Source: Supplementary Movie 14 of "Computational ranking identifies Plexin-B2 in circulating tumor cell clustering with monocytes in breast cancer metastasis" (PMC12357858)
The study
The authors ask whether the single-pass transmembrane protein Plexin-B2 (gene PLXNB2, or PB2) affects how breast tumor cells associate with each other and with blood cells. They remove it or add back altered versions and film the cells in culture.

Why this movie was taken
It is one of a set comparing control cells, PB2 knockout cells, and knockout cells given full-length or mutant PB2. Here, human MDA-MB-231 PB2 knockout cells express dECTO, a mutant lacking the extracellular domain. In this assay, 20,000 cells per well are plated as a single-cell suspension in PolyHema-coated 96-well plates and imaged in an IncuCyte. Green is fluorescence from the tumor cells, probably eGFP (a Luc2-eGFP label and/or the Cas9-GFP virus); the label is not stated for this movie. Single panel, 10 frames, no printed clock; the frame interval is not given. Scale bar 300 µm; field 1.70 x 1.27 mm.

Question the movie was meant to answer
How are knockout cells carrying the dECTO mutant arranged over time in suspension, as single cells or in groups, and how large are any groups?

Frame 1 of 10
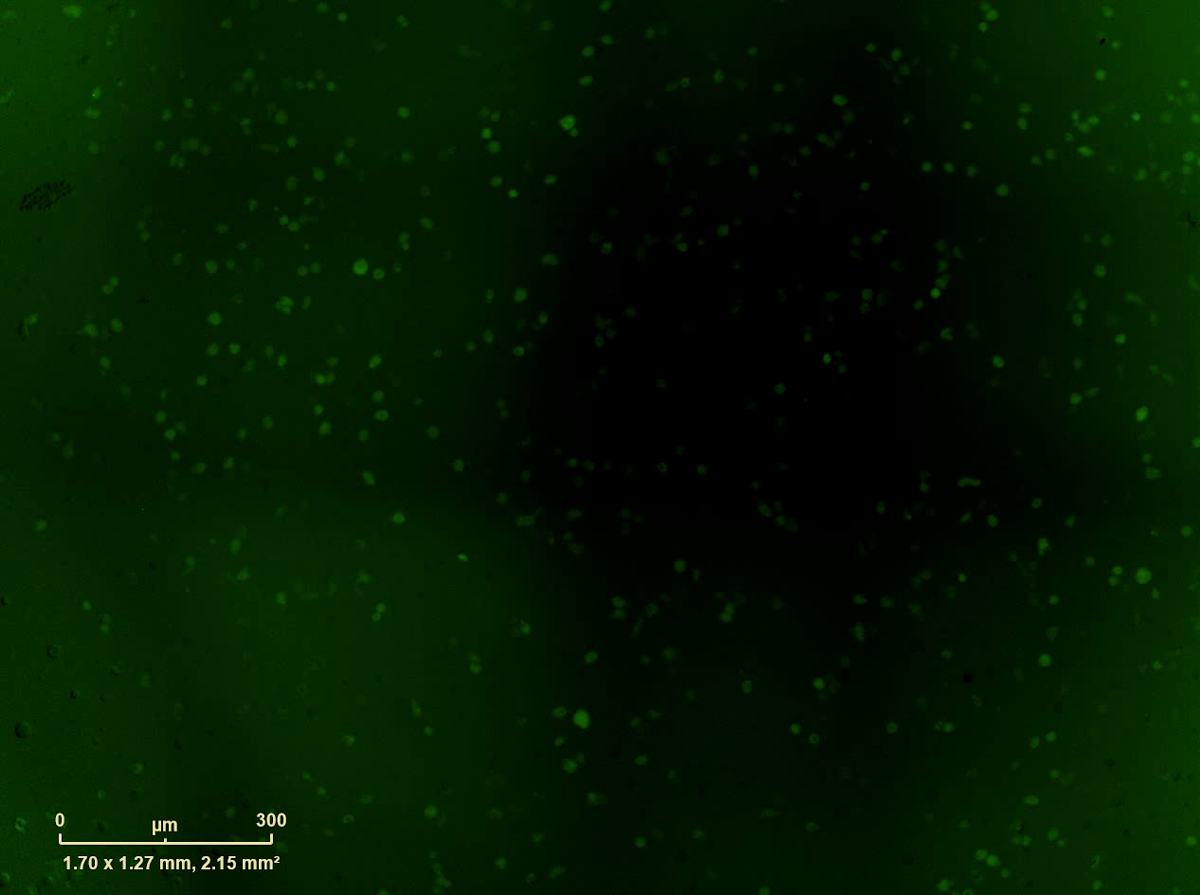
These MDA-MB-231 breast tumor cells have only each other to hold on to, because PolyHema keeps proteins and cells from sticking to the well floor. Any group must therefore form by cells drifting or crawling into contact and then bonding. This line is known to lack E-cadherin, so its clustering leans on other surface proteins; in other work, CD44 and ICAM1 serve this role. Plexin-B2 normally presents a large extracellular domain that binds class 4 semaphorins, joined through one membrane span to a cytoplasmic part that regulates Rap and Rho GTPases, and so adhesion and the cytoskeleton. The dECTO mutant keeps the membrane and cytoplasmic parts but cannot bind partners outside the cell. Put into knockout cells, it asks whether the inner part alone can support cell grouping.

At the start the population is still essentially a single-cell suspension. Most fluorescent cells are separate, rounded and about 15 µm wide, as expected without a substrate to spread on. A few pairs and short rows touch, and occasional larger bright bodies, about 25 µm, could be big cells or tight doublets. Contact alone does not show adhesion, since settling can place cells side by side. Uneven background makes brightness a poor guide to reporter level.

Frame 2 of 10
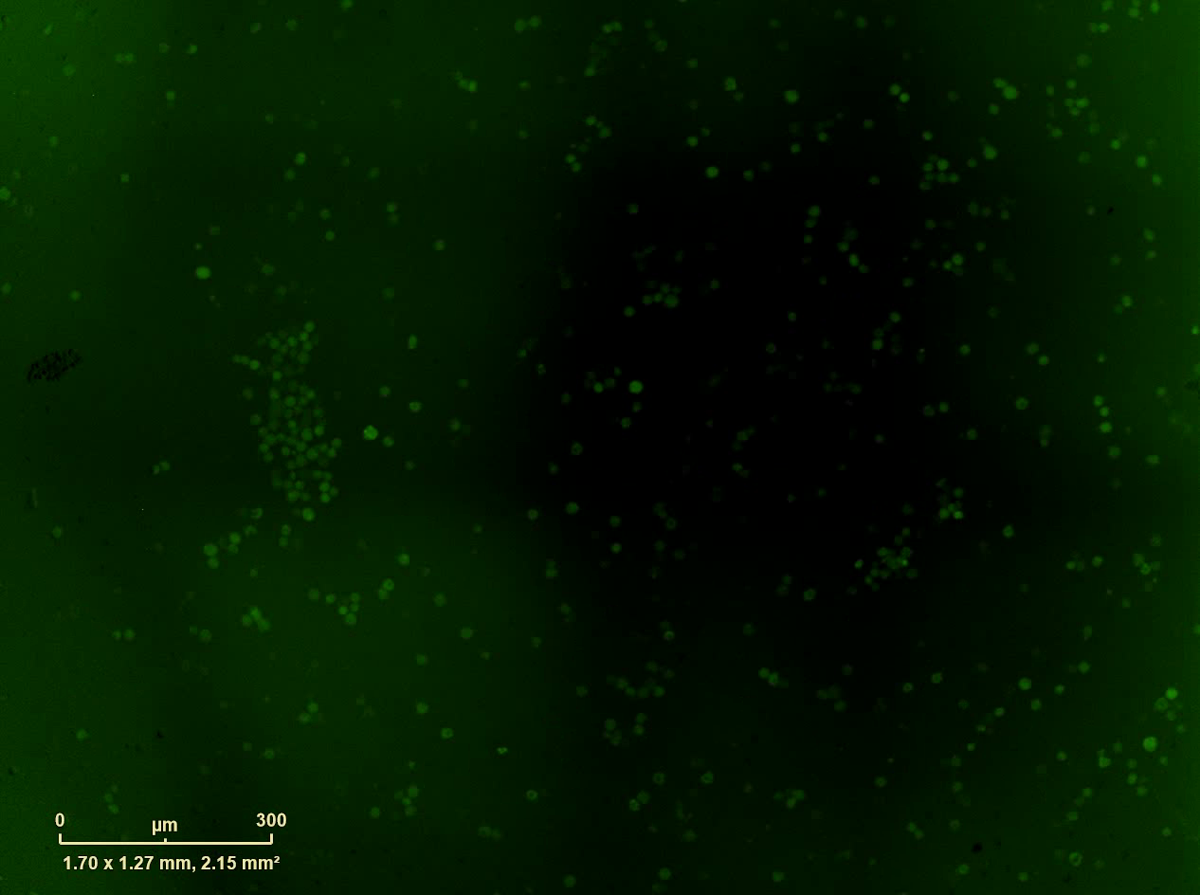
The knockout cells carrying dECTO have begun to gather, but they are crowding more than fusing into tight clusters. One loose patch of roughly 80 cells, about 120 by 270 µm, now lies where cells had been scattered. Its surroundings look thinner, which suggests that neighbours moved in rather than one cell dividing. Elsewhere, groups of about 5 to 15 have appeared, while many cells stay single or in pairs. The view itself moved by about 240 µm, carrying recognisable cells and debris together, so that common displacement is not migration.

Within the large patch, individual cells remain round and separate in outline, with gaps between many of them. Strong adhesion would be expected to flatten cell borders and pull the group into a compact ball, so bonding here is probably weak or still early. Settling into a shallow dip in the PolyHema, or fluid currents, could collect cells just as well. Whether the patch tightens or disperses will help separate adhesion from passive collection; neither result alone would isolate dECTO's contribution.

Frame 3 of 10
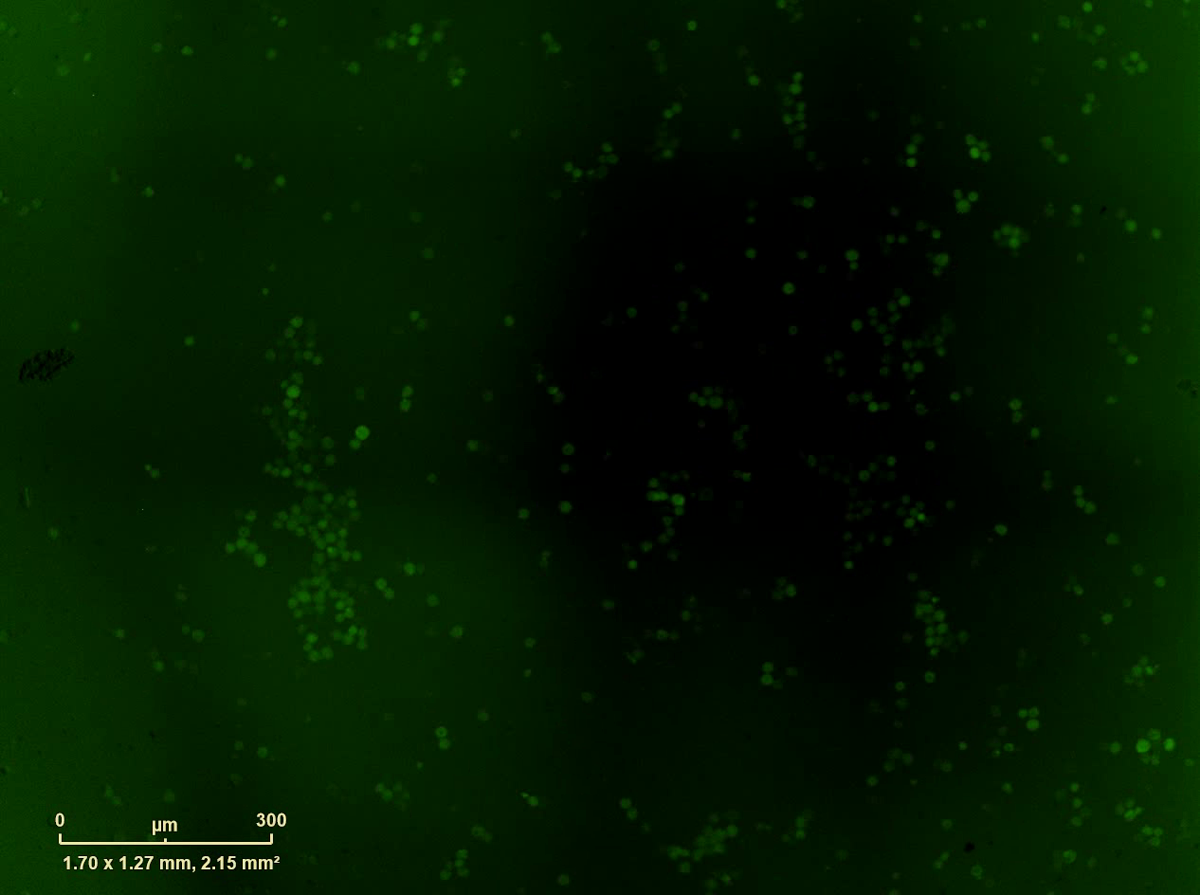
The dECTO cells are still gathering, and their largest group is growing longer by linking up neighbours rather than by tightening. The loose patch has lengthened from about 270 to nearly 480 µm and gained roughly 20 linked cells, while the number of cells in and around it hardly changed, so nearby cells and small groups probably joined its end. Spacing between neighbours stayed near 16 µm, but there are gaps, with strings of round cells joining denser parts. A strongly bonded aggregate would be expected to round up instead, so cohesion looks limited and passive collection could explain much of this patch.

Near the middle of the field, a short row ending in a larger cell appears to have travelled roughly 160 µm with its arrangement intact, and a neighbouring bright cell seems to have moved in parallel. The dark debris barely shifted, so this is probably fluid flow or cells sliding over the coating, not view movement or directed crawling. Keeping formation fits weak adhesion, but a shared current could also do it.

Elsewhere, small groups are more common, mostly 3 to 10 cells, with one near 20. At least one has overlapping outlines that may mark tighter contact. Many single cells and pairs remain.

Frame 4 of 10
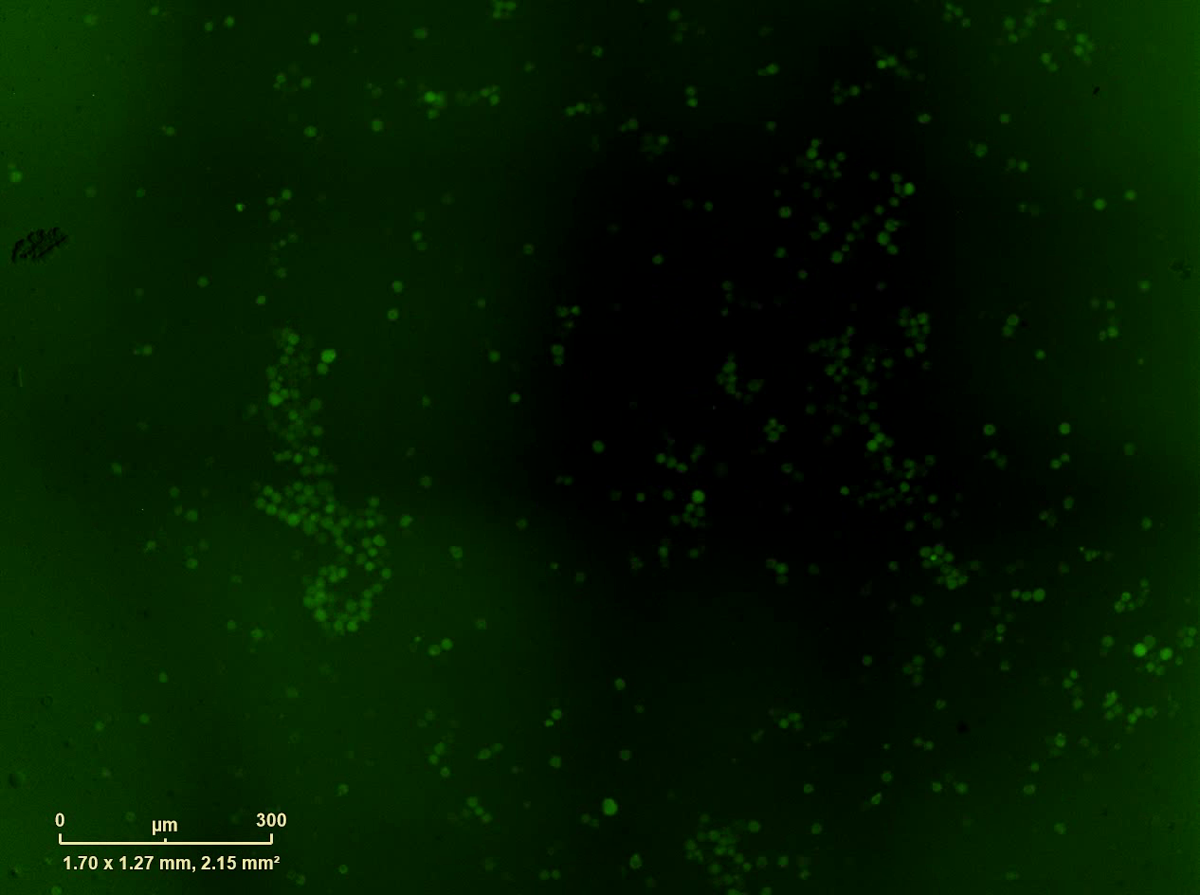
The dECTO cells in the largest group are folding together as one body, without pulling into a ball. The strung-out patch has drawn into a more continuous, winding band about 430 µm long, and its lower end curls around a cell-free centre. It still holds roughly 100 cells, and neighbours remain about 16 µm apart, so the group has closed its gaps more than it has tightened. Cells touch along most of this band but stay round, as expected if bonds hold neighbours without enough contractile tension to flatten their borders. Weak adhesion may help hold the band, although a current could also pack and fold it.

The view moved about 170 µm, judging by the debris. Relative to that debris, the large patch travelled roughly 150 µm, but a bright cell near the right edge only about 30 µm. Such uneven drift fits local flow over a non-stick floor, which brings cells into contact.

Elsewhere, a few compact rosettes of about 5 to 10 cells sit among loose crowds, and many cells remain single or paired.

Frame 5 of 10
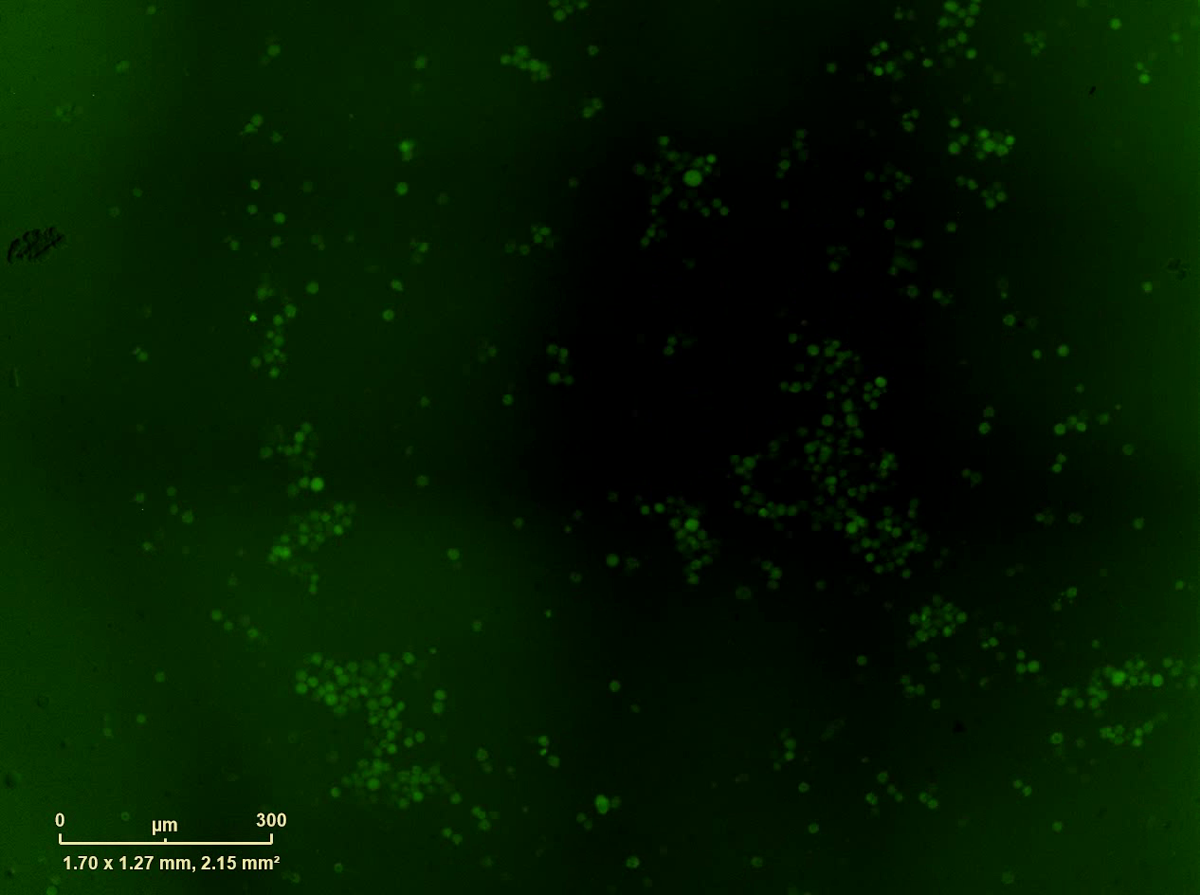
The dECTO cells are gathering into larger groups, but bonds between them still give way easily. The winding band has slid about 180 µm and broken: roughly 30 cells trail behind a lower piece of about 80, with a nearly empty gap between, and its curled end has opened out. Frame 4's case for adhesion holding the band is therefore weaker; any bonds seem too weak to resist shear, although cells within each piece still move together.

Meanwhile, loose strings and small groups already lying near the middle have closed up into a new patch of over 100 round cells, about 330 by 270 µm and enclosing cell-free space. Cell number in that area rose only by about a quarter, so most of the patch came from neighbours linking up, with some further cells probably drifting in.

Debris and several isolated cells and pairs barely moved, even beside travelling groups. Uneven flow alone explains this less well than some cells catching on the coating while others slide. Compact groups of about 20 persist, so bonding may be stronger locally.

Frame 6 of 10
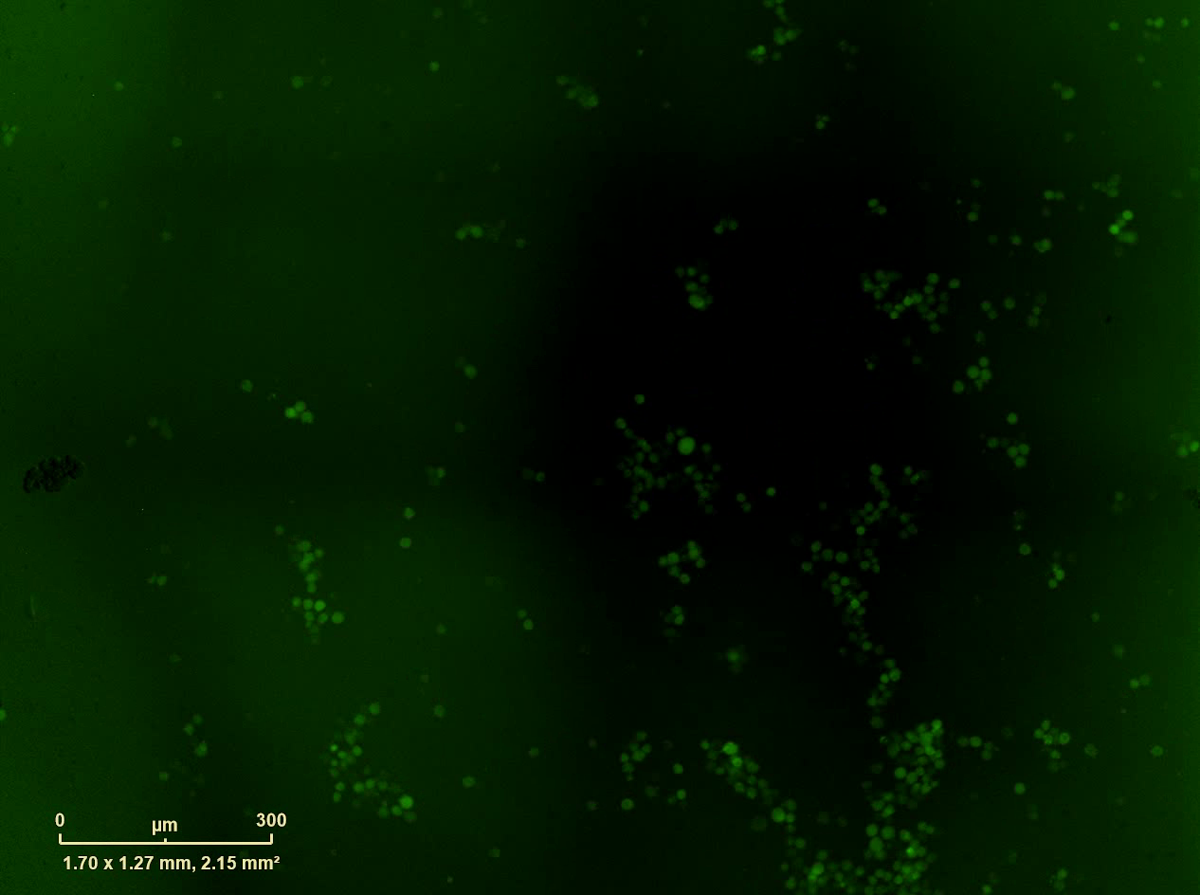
The dECTO cells are being drawn along into a thin chain and denser clumps, so their contacts are being rearranged rather than steadily consolidated. Debris shows that the view moved about 330 µm, carrying the lower-left clump of about 80 cells out of sight; its loss is not dispersal. After allowing for this, the broad 100-cell patch no longer lies where it was. A broken chain about 350 µm long, only one to a few cells wide in places, now leads toward a clump of roughly 30 to 40 cells, and a curved band continues from the clump to the field edge, which cuts it off. Clump and visible band together hold about 100 cells.

The group around one large cell has also moved, about 60 µm toward that edge. The patch may therefore have slid down to become the clump and band, with loose cells that lay behind it forming much of the chain. Shear drawing out the patch itself would look similar, and cells cannot be followed one by one to decide.

Cells in the clump overlap more than in the earlier patch, which could mean firmer bonding or simple piling up. Cells are still mostly round, and small groups and singles remain: weak, reversible adhesion combined with transport still fits best.

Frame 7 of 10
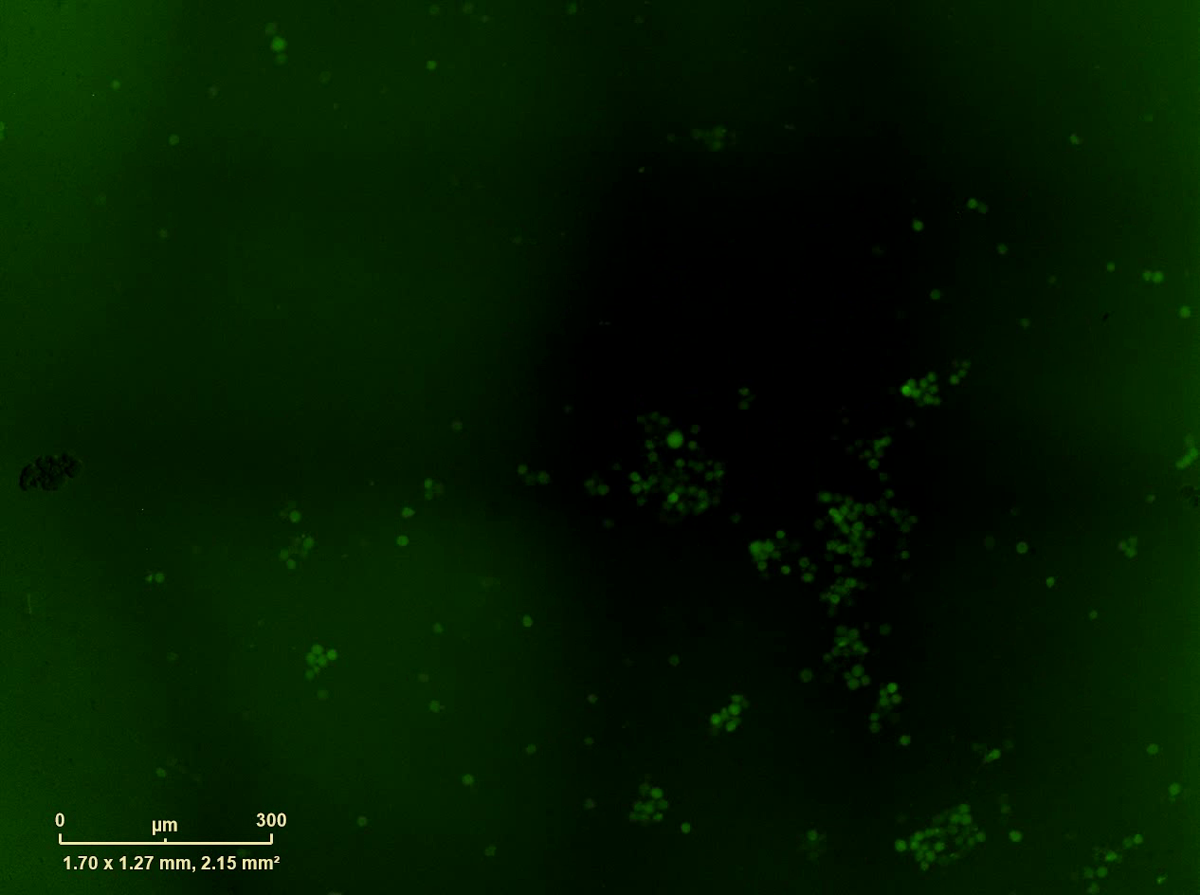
The dECTO cells are repacking into rounder groups, although these still do not become smooth, tightly bonded balls. The view is nearly steady, so most of this change is real cell movement. Around the recognisable large cell, two loose arms have folded into a rounded patch roughly 140 µm across. It holds about 40 cells, much as before, so the group has changed shape rather than grown. A small rosette just below it has disappeared; it may have joined, or may be the small cluster now beside the chain.

The upper chain has thickened into a clump of similar cell number, while its lower part has broken into separate clusters. Contacts are therefore being gained and lost along one structure, which fits weak, reversible adhesion. The former dense clump may have slid about 120 µm to become the compact group near the lower edge. About a third of the visible cells are gone, including the curved band, which lay at the field edge and has probably left, so this loss is not evidence of dispersal.

Several isolated cells and pairs stayed put while groups moved, again suggesting local catching on the coating. Most grouped cells remain round and separately visible.

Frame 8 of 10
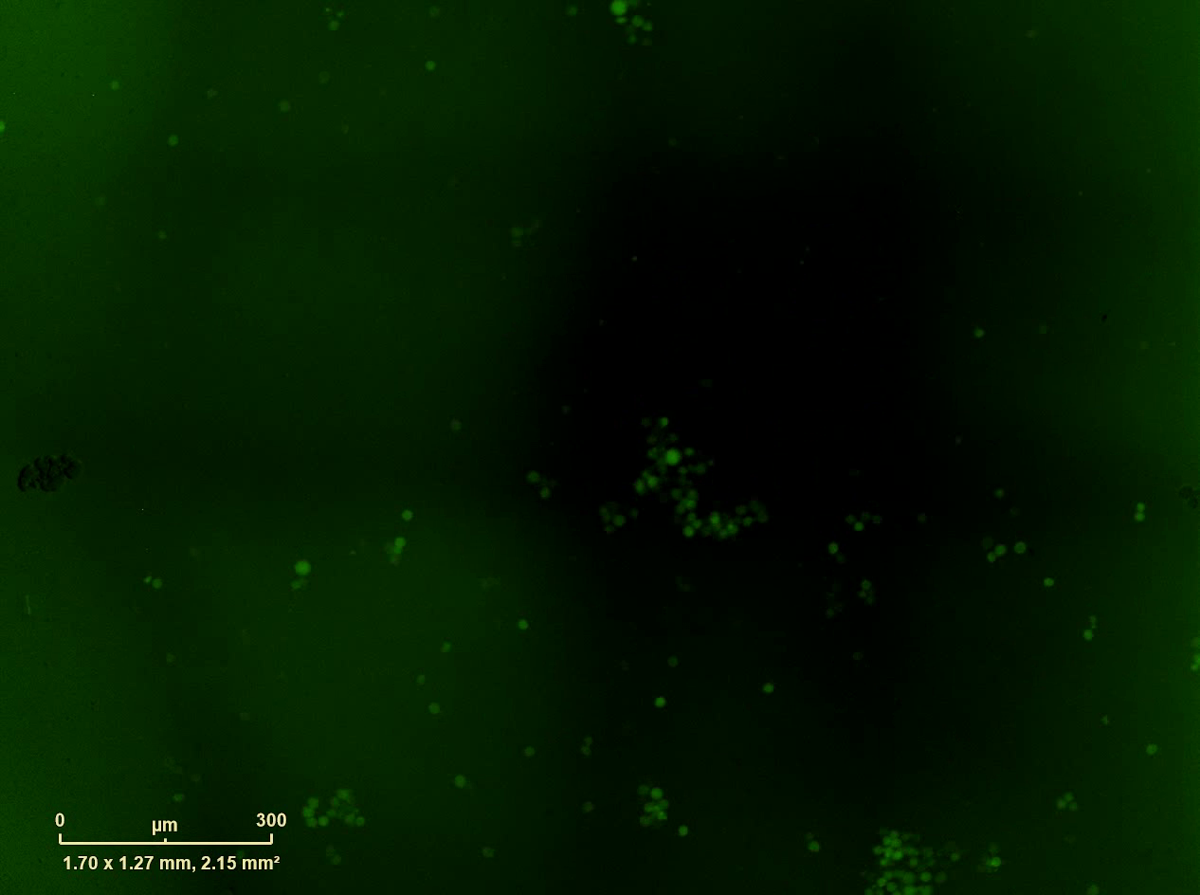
The dECTO cells still form mobile groups that change shape, and the compaction seen in frame 7 did not last. The rounded patch around the large cell stayed nearly in place and still holds roughly 40 cells, but it has been redrawn into a bent band with arms about 160 and 120 µm long. Neighbours therefore keep enough contact to stay together while changing places, as weak bonds would allow.

The view is steady, yet the clumped chain beside this patch is gone, leaving only a few groups of about 3 to 5. No matching spread of single cells appeared, so most of it was probably carried out of the field as groups. The clump cut off by the lower edge, with at least 30 cells showing, need not contain them, because a compact group of similar size already lay there. The fall in visible cells therefore does not show dispersal or death.

A rosette of about 10 cells and several singles barely moved, again fitting local catching on the coating.

